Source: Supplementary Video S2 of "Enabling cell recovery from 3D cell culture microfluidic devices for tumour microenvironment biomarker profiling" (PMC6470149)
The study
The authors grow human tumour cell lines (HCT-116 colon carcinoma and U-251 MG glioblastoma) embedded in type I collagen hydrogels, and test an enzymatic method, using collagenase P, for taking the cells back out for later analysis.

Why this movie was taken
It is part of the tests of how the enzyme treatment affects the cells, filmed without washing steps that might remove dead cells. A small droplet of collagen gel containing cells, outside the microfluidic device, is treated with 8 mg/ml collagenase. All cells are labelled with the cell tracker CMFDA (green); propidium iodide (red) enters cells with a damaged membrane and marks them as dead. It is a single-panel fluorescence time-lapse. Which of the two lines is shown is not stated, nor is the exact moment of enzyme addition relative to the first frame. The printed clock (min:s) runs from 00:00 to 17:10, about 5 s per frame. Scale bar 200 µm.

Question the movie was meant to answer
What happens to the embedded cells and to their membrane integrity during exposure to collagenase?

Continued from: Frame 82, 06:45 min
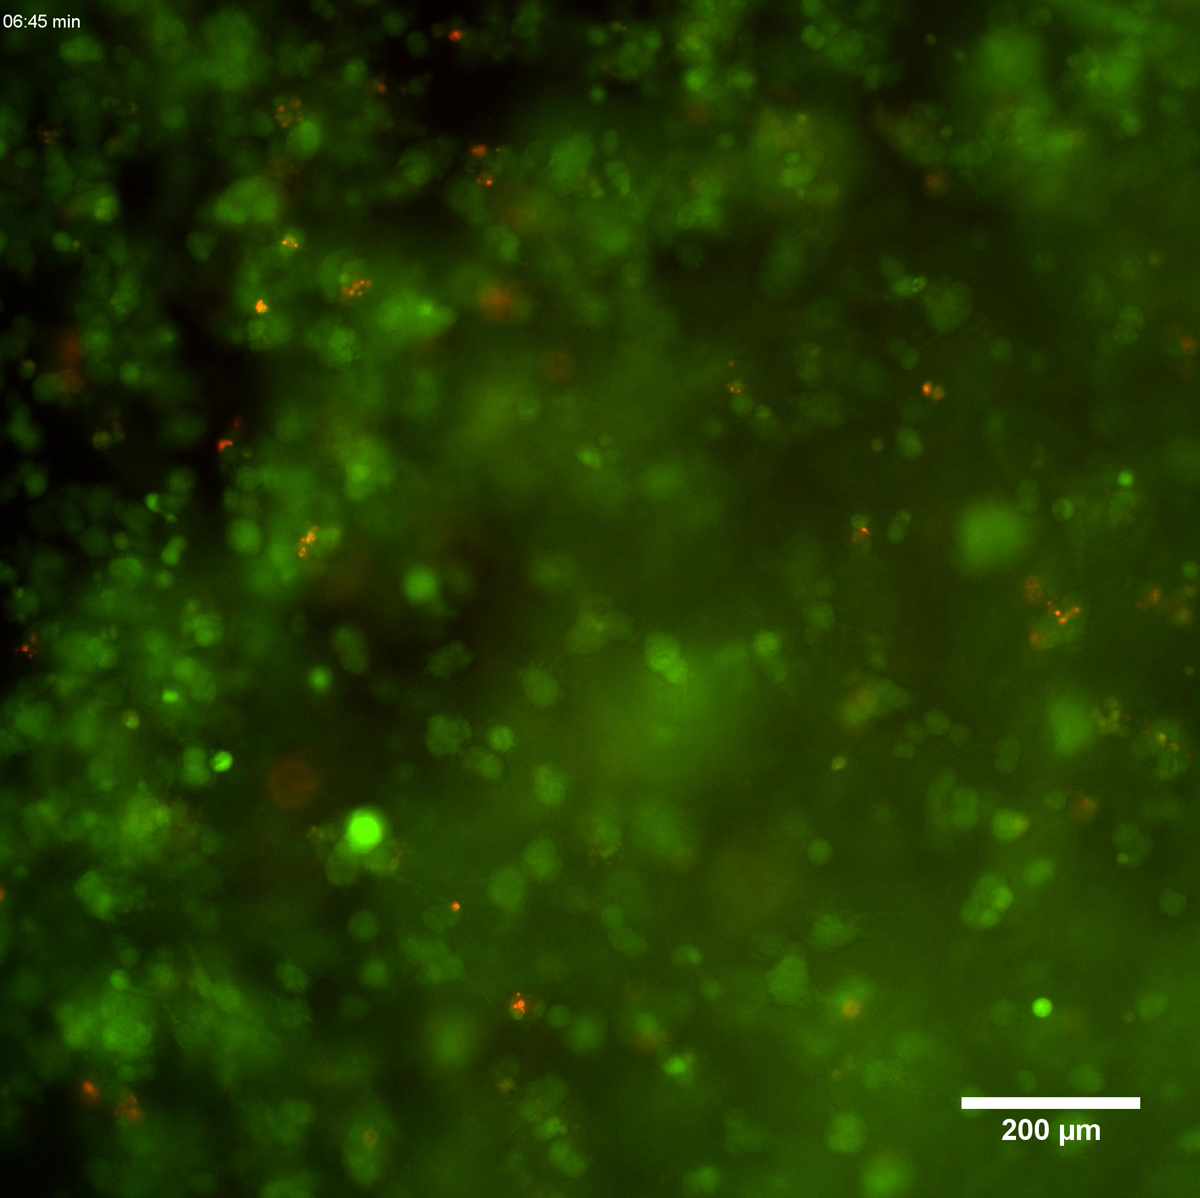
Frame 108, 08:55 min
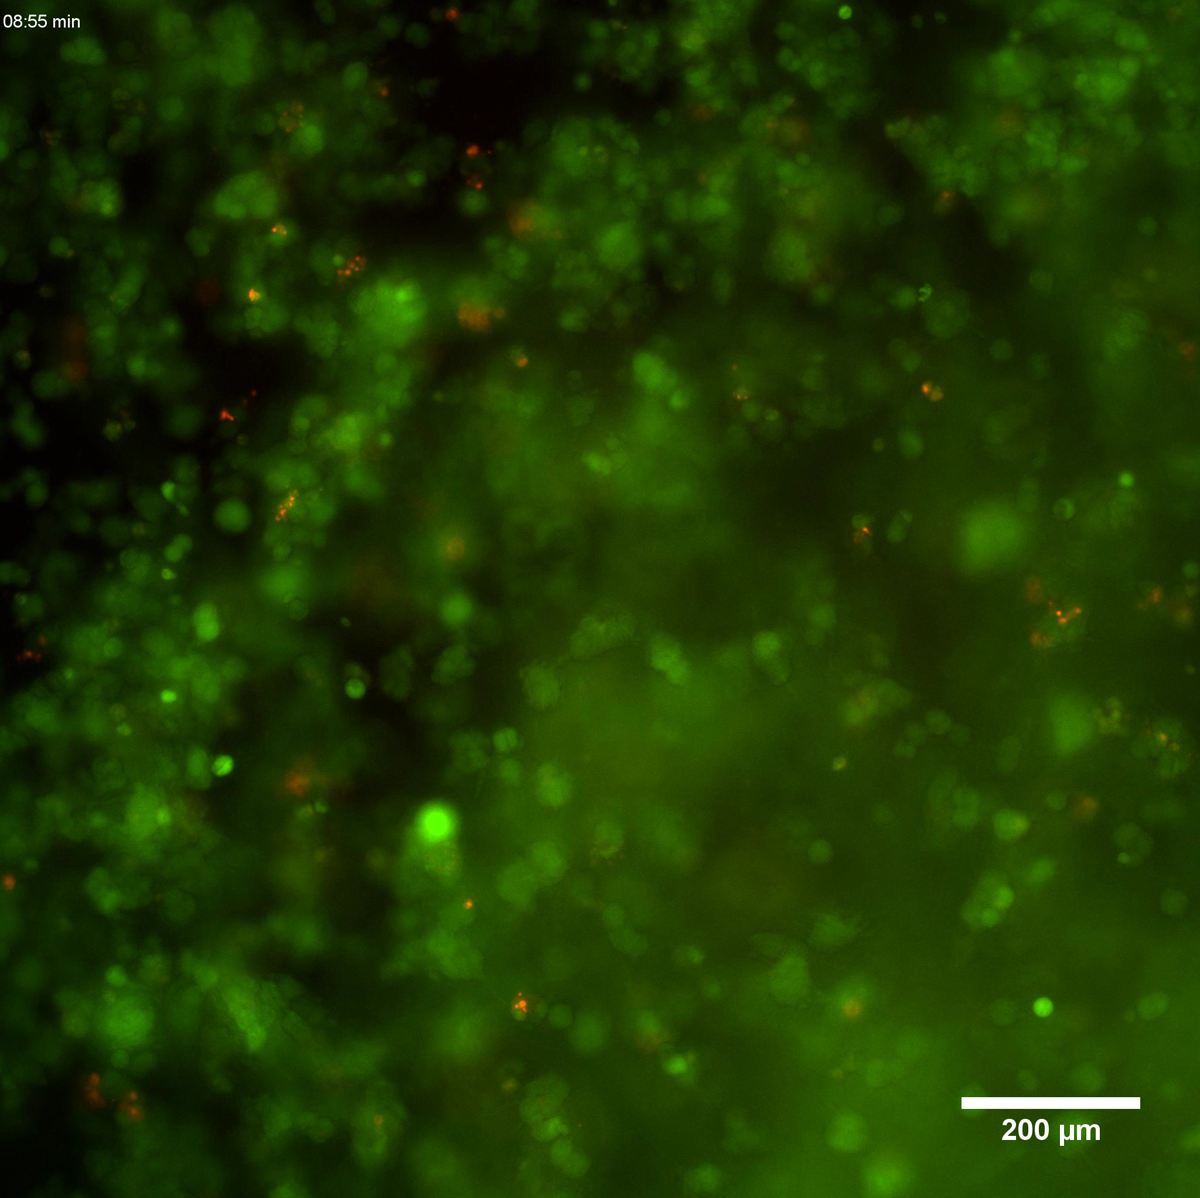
The collagen around the strongly CMFDA-labelled cell has now given way. After minutes of near-anchorage, it travels about 80 µm inward, fastest from about 07:30 to 08:10, then slows. At least one attached companion stays with it, so those contacts outlast their support. Yielding then slowing suggests strain built up until fibrils failed, then met firmer gel, although a changing current could do the same.

Farther up the left border, a fragmented propidium-positive cell moves about 40 µm up and outward. These opposing motions accompany a widening sparse gap, arguing against uniform recoil and suggesting separation or circulation in softened gel. Cells along the upper edge also sharpen into a denser layer, so loosening probably extends there, while the right interior stays anchored.

The diffuse dead cell previously thought to be leaving focus now sharpens again, so that was no lasting departure. Another emerges from an already stained blur; neither demonstrates new membrane failure.

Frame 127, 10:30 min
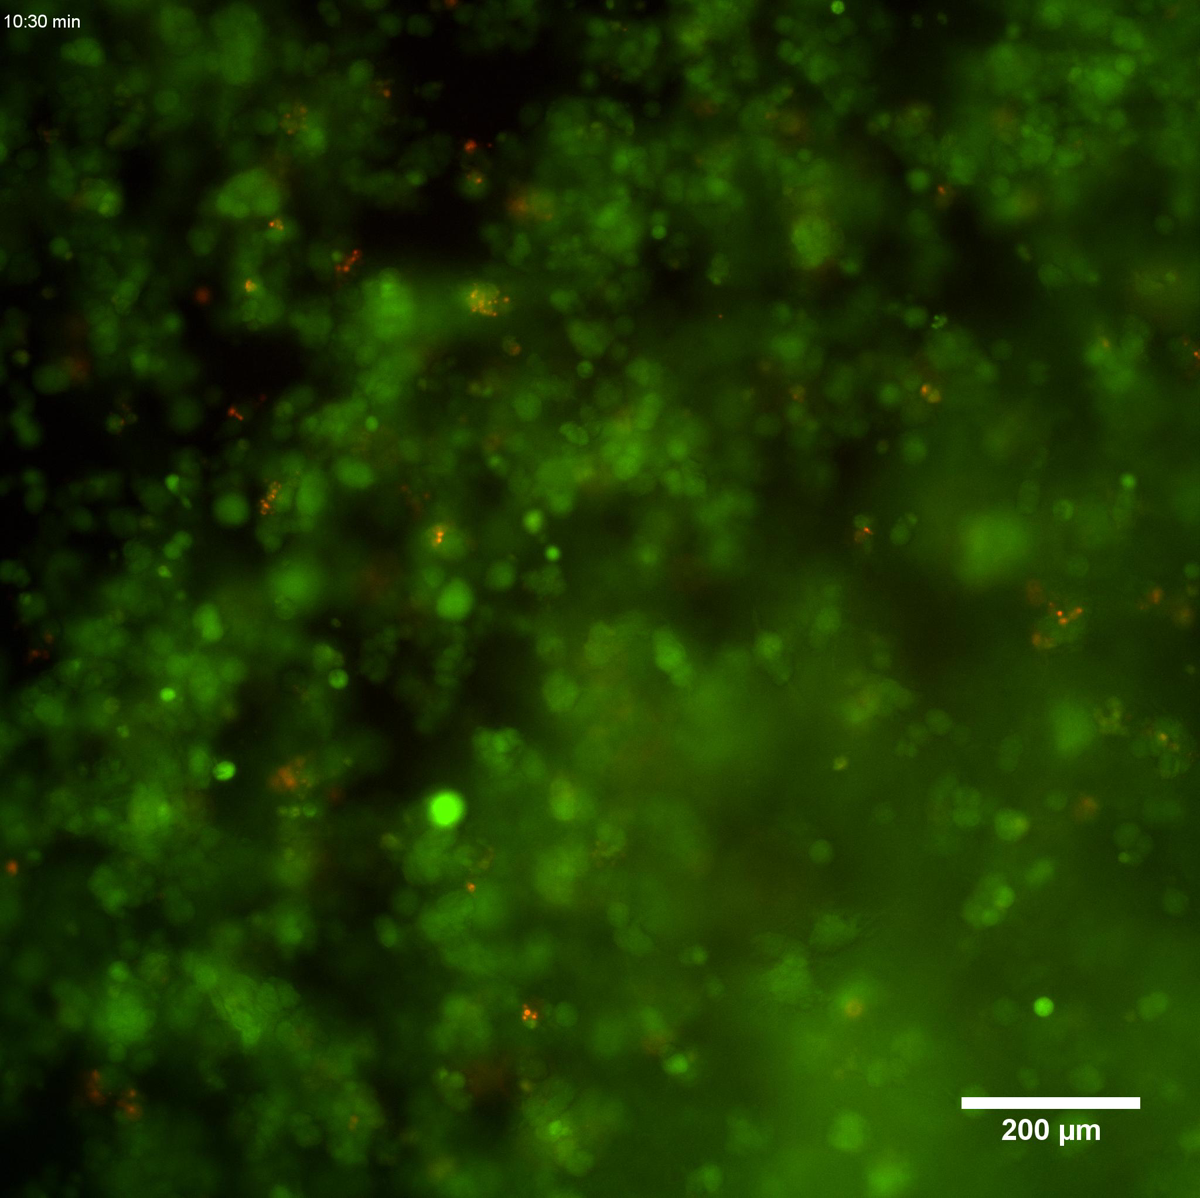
Loosening has reached the upper interior, between the strongly CMFDA-labelled cell and the upper edge, where the gel is letting cells change depth. What was a diffuse haze resolves into a crowded layer of separate cells, mostly from about 09:40 to 10:15. Two small CMFDA-labelled cells sharpen almost in place, so their motion is mainly vertical, probably settling as fibrils are cut. A neighbouring cell also shifts about 30 µm toward the upper edge. The right interior, below the upper margin, keeps its positions and focus, so this is local softening rather than refocusing.

The strongly labelled cell moves about 20 µm farther inward until about 10:00, then turns back by roughly 10 µm and comes into sharper focus. Cells nearer the left border also went inward as the front reached them and then drifted back. Gel under tension may first pull cells inward, and freed material may then slump toward the digested side, though a changing current could do the same. The dim companion beneath the labelled cell looks less closely joined, so that contact may be weakening.

Two propidium-positive cells resolve into specks, but both were already stained blurs. The newly focused CMFDA cells show no evident propidium, suggesting that loosening has not breached their membranes.

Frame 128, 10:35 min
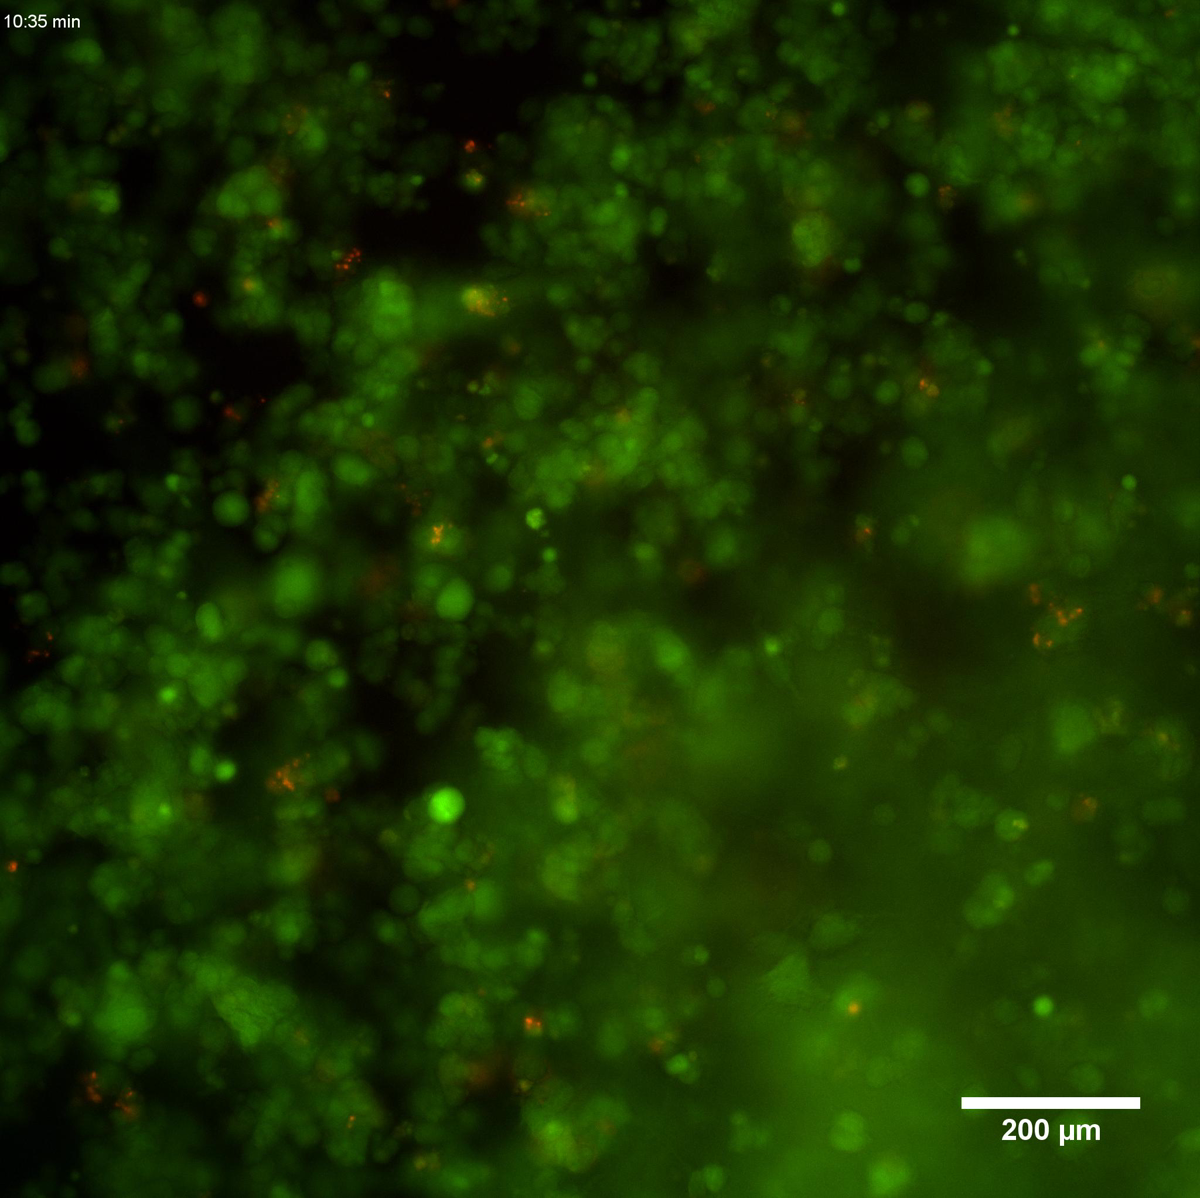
The cells mostly stay where the gel holds them across this step, and their change in appearance is best explained by a second pause with refocusing. CMFDA and propidium signals fall by about 9% over the whole field at once. The released cells at the centre and upper left sharpen while anchored cells at the lower right blur, so the focal plane has probably moved to the depth where freed cells are collecting. Sideways shifts are mostly only a few micrometres, yet about four times those of neighbouring steps, so more than five seconds may have passed.

The strongly CMFDA-labelled cell moves only about 4 µm but looks dimmer, with uneven signal inside. A membrane breach could release CMFDA product, but the cell gains no visible propidium and has come into better focus: its halo shrinks, its apparent diameter falls from about 38 to 34 µm, and its signal no longer saturates. An anchored CMFDA-labelled cell at the lower right dims by about 20% in the same step. Leakage is therefore not needed to explain the change.

To its left, the diffuse propidium-positive patch resolves into several specks, consistent with nuclear fragmentation in cells already dead. Other stained cells blur, so neither change indicates new death or recovery.

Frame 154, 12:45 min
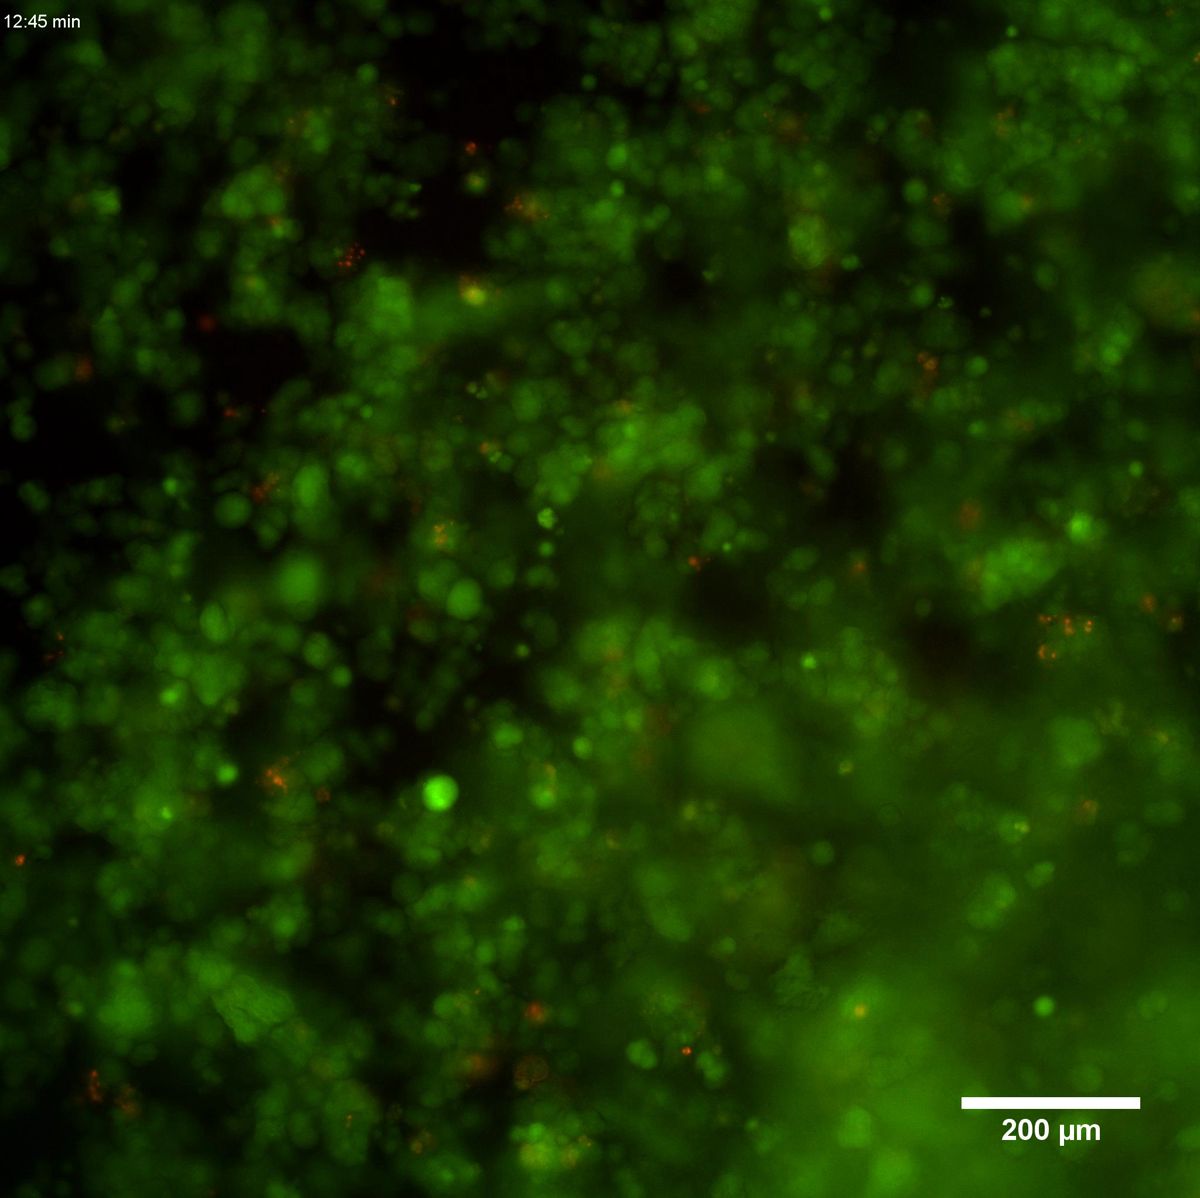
The loosening has now crossed the centre and reached the centre-right, where collagen held the cells until now. A small CMFDA-labelled cell there drifts about 40 µm away from the yielding border, mostly before 12:00, then slows. Nearby haze resolves into a cluster of cells beside a widening sparse gap, mainly after about 12:00. Cells farther down the right side hardly move, so this is probably local loss of fibril support rather than refocusing. A fragmented dead cell on the right shifts only about 10 µm, suggesting that partial strain reaches it first.

The strongly CMFDA-labelled cell creeps back about 15 µm toward the upper left. It stays bright and round without visible propidium, and its CMFDA signal above the surrounding haze does not fall, which argues further against leakage.

One dead cell near the lower centre sharpens from an already stained blur. A mottled propidium-positive cell nearby is already a faint stained ring at 10:35. The ring tightens into a compact mottled body, and its total propidium signal stops rising by about 12:00, so it has mostly settled into focus; a little extra uptake cannot be excluded.

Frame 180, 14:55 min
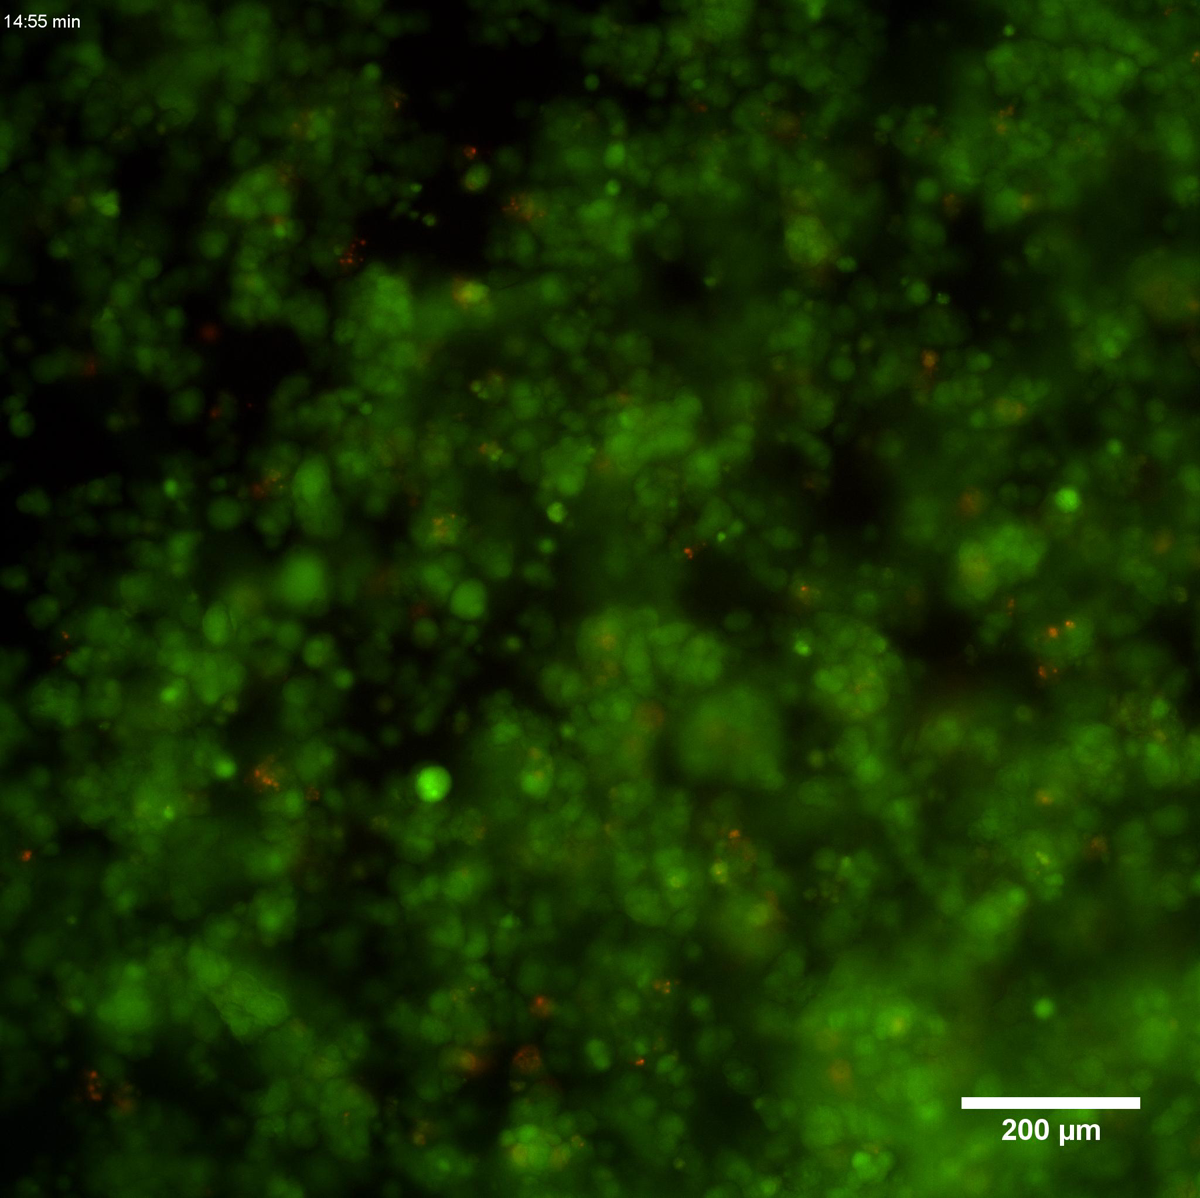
The loosening has now reached the lower right, the last large region where cells still hung at different depths. Haze there resolves into separate CMFDA-labelled cells, first toward the lower centre from about 13:30, then in the dense lower-right patch from about 14:10. A round CMFDA-labelled cell beside that patch stays sharp and in place, so the neighbours are probably settling toward its depth rather than being refocused. Farther up, a bright CMFDA-labelled cell on the right drifts about 30 µm toward the upper edge, and much of the centre moves 15 to 25 µm back toward the side that loosened first.

Cells along the upper left, where movement began, now barely shift. They have probably come to rest on the surface below, although this view cannot show depth directly.

A group of propidium-positive specks near the lower centre emerges from an already stained blur. Another dead cell on the right also has a stained precursor: a faint ring visible by about 13:55, which tightens into a compact bright body by about 14:35. It is therefore more likely settling into focus than newly breached. The strongly CMFDA-labelled cell creeps about 15 µm and still shows no propidium. Most released cells therefore still appear intact.

